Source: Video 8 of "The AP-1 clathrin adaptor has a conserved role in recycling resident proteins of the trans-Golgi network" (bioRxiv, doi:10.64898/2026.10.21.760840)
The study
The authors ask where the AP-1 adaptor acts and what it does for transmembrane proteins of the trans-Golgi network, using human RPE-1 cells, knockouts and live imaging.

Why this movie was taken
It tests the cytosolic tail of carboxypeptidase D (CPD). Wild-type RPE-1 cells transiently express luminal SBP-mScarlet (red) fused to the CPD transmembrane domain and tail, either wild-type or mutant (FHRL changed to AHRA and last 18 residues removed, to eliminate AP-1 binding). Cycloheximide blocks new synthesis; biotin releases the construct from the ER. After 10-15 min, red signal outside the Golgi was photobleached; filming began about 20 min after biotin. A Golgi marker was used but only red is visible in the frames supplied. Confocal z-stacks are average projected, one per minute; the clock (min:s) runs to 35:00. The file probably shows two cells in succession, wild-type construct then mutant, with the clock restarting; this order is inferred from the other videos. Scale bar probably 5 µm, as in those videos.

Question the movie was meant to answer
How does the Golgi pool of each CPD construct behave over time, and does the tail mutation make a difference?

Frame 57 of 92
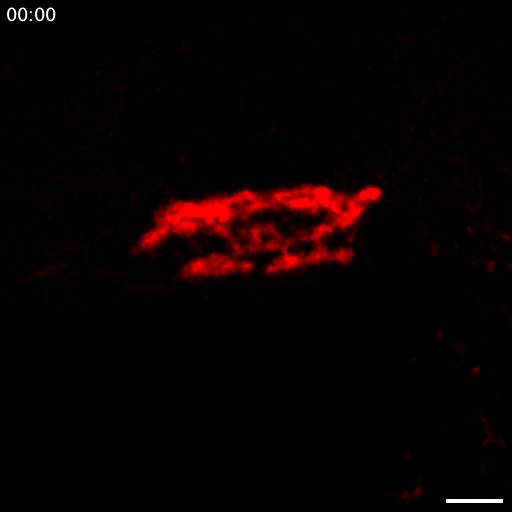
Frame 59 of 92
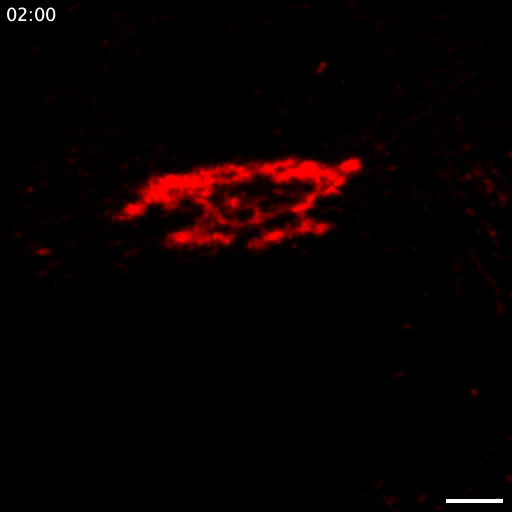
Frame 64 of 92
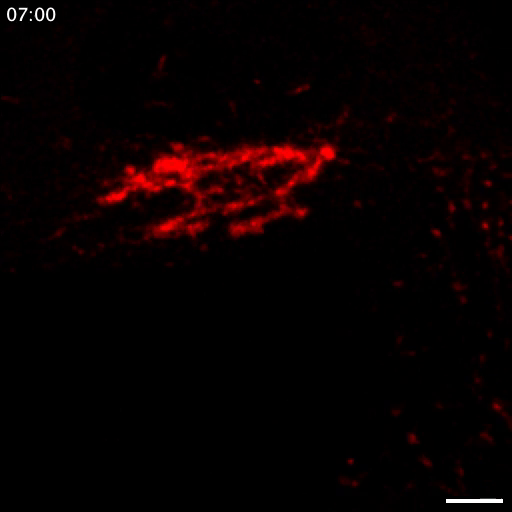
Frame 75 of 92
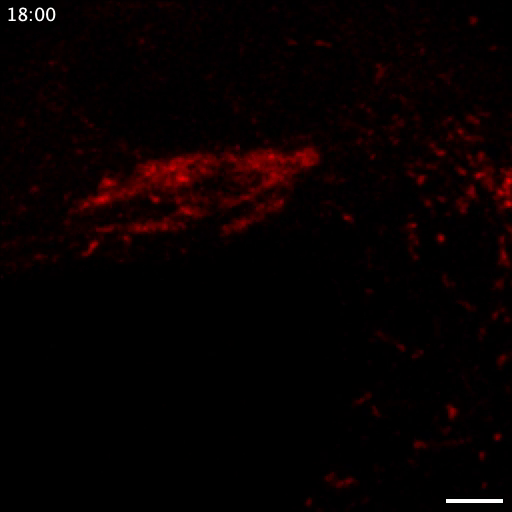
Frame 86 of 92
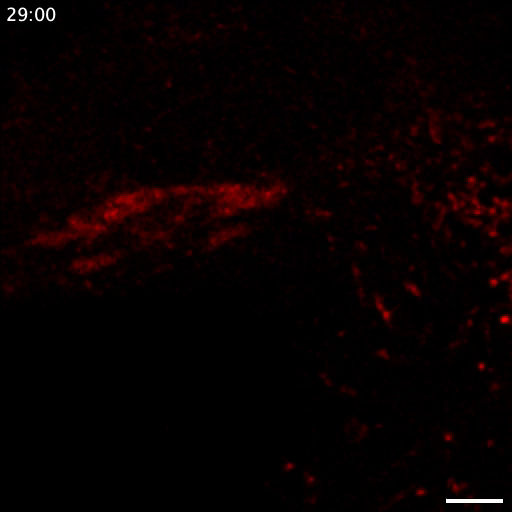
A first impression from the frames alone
The mutant CPD pool empties at a near-constant fractional rate from a standing Golgi, with no clear retained plateau. Seen: the ribbon dims along its whole length, to roughly a fifth of its start by 35:00, yet the long side and two short strands remain recognisable. The wild-type pool ends only about 6% lower. The notes measured similar fractional losses in successive intervals (half-time near 13 min). Inference: the mutant tail leaves one apparent exit step from a well-mixed pool, and wild-type retention is a large effect. A simple cisternal conveyor might be expected to give a lag and then a more linear exit. Clipping at the start hides some early loss, there is one cell per construct, and removing 18 residues may disturb other adaptors.

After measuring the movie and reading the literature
Mutant CPD leaves the Golgi, slowing late
In the one cell filmed, carboxypeptidase D with a tail that cannot bind the AP-1 adaptor drains from the Golgi to about a quarter of its start in 35 minutes while the normal version stays, as the paper already plots; the drain seems to slow late, and it does not show a single well-mixed exit step.

What could not be tested comes first. Raw intensity inside the Golgi marker, single-cell curves, the two tail changes separately, and CPD in AP-1 knockout cells are not in these files. The shape of the CPD curve therefore rests on one filmed cell and a published mean read by eye.

The main event is real. The mutant-tail cell loses about three quarters of its Golgi signal in 35 minutes, passing half at 14-16 minutes, while red puncta build up outside; the WT-tail cell ends 7% lower. The ribbon dims evenly along its length.

The claimed rate law is weaker. Loss runs near 5.6% per minute between 5 and 14 minutes and 2.7% after 25. Late slowing appears in 9 of 10 ways of measuring. The exception, a tight mask, shows none; that mask shrinks by a quarter after 20 minutes, and fixed-area measurements slow in 4 of 4. A pure exponential imposed on the WT cell never slowed in 12 runs, so the pipeline does not invent it, though moving carriers were not simulated. The mean of nine published cells slows too. Mutant furin slows clearly in the WT cell; in the AP-1 knockout cell it is undecided. The signal is still falling at the end, so no plateau is shown.

Even a perfect exponential would not prove one exit step from a mixed Golgi. Filming starts about 20 minutes after release, so a lag could be over, and the projection cannot separate cis from trans. A study of Golgi exit kinetics showed that exponential-looking emptying arises without mixing, and that a flat start appears when cargo enters an empty Golgi. Figure 8 images were corrected with a fitted exponential, so absolute rates are uncertain. Single clips can also mislead: ESCargo left the one filmed knockout cell faster than the WT cell, opposite to the published means.

The best explanation is the authors' own: without its AP-1 signals the protein behaves as secretory cargo. Figure 9 shows mutant CPD at the surface from 30 minutes, though some stays near the nucleus at 90 minutes in the cell shown. That AP-1 alone is responsible is inferred, because the truncation also removes a TBC1D23 site.

Figure 8D already plots the comparison, and fitting such curves with a decay plus offset is established practice. What remains is an unexplained late slowing, visible in that plot. The finding is ordinary and its mechanistic addition is unsupported.

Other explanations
1. One exit step from a well-mixed pool (the reader's inference). For: first-order description is fair, eye-read Figure 8D fits k~0.045 within about 0.05; even dimming; tight mask and most KO-furin variants show no slowing. Against: slowing in 9 of 10 variants and in the published mean. Even dimming along a ribbon does not test cis-to-trans mixing. About 20%.
2. Several steps or cisternal progression. For: slower first minutes; over the whole record two-step plus floor beats exponential plus floor in 2 of the 3 background choices, by 10-26, but after 9 min they tie. Against: start is clipped; filming begins ~20 min after release, so any lag may be past and its absence would not refute this. Not excluded; about 35%, overlapping with the main explanation.
3. Bleaching or its correction makes the curve. Against: WT stays flat and non-Golgi red rises. Below 5% as main cause; a bias on k is likely.
4. Drift, mask or focus. Mask choice does alter the late slope, but cannot explain a loss of 70-80%. Below 5% for emptying; about 20% for the slowing.

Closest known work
Nearest: the source preprint, Figure 8D (opened): same construct, assay and curve. Left over: only the unnamed shape of the curve (late slowing), which a reader can see in that plot.
PMC9861033 (opened, passages): confirms roughly exponential Golgi exit, finds a flat or linear start when cargo enters an empty Golgi, and shows by simulation that exponential decay does not require a mixed Golgi; it discusses Patterson et al. 2008 (not opened). Other cargoes, no AP-1.
PMC7586228 (opened, passages): fits Golgi loss of transmembrane cargoes with first-order decay plus an offset. Other reporters.
PMC11194673 (opened, keyword passages): commentary on AP-1 recycling; no CPD-tail passage returned.
PMC11567898: listing only. Kalinina et al. 2002 (truncated CPD tail): known only through the source.

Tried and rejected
Linear drain (dAICc 52-101) and zero-floor two-step: poor fits. Clipping as sole cause of the slow start: hides 2-3%. Region-specific emptying: not seen. Whole-field constancy as proof of no bleaching: rejected, images corrected. Pipeline or haze as source of the slowing: 0 of 12 synthetic runs slow. My earlier statement that neither mutant-furin clip keeps a constant rate: withdrawn, the KO clip is undecided.
Single-cell clips need not match means: in my marker-mask traces ESCargo left the KO cell faster than the WT cell (0.03 against 0.17 at 40 min), opposite to Figure 1C, with heavy KO clipping. This warns against reading rates from one display-scaled cell, including this one.

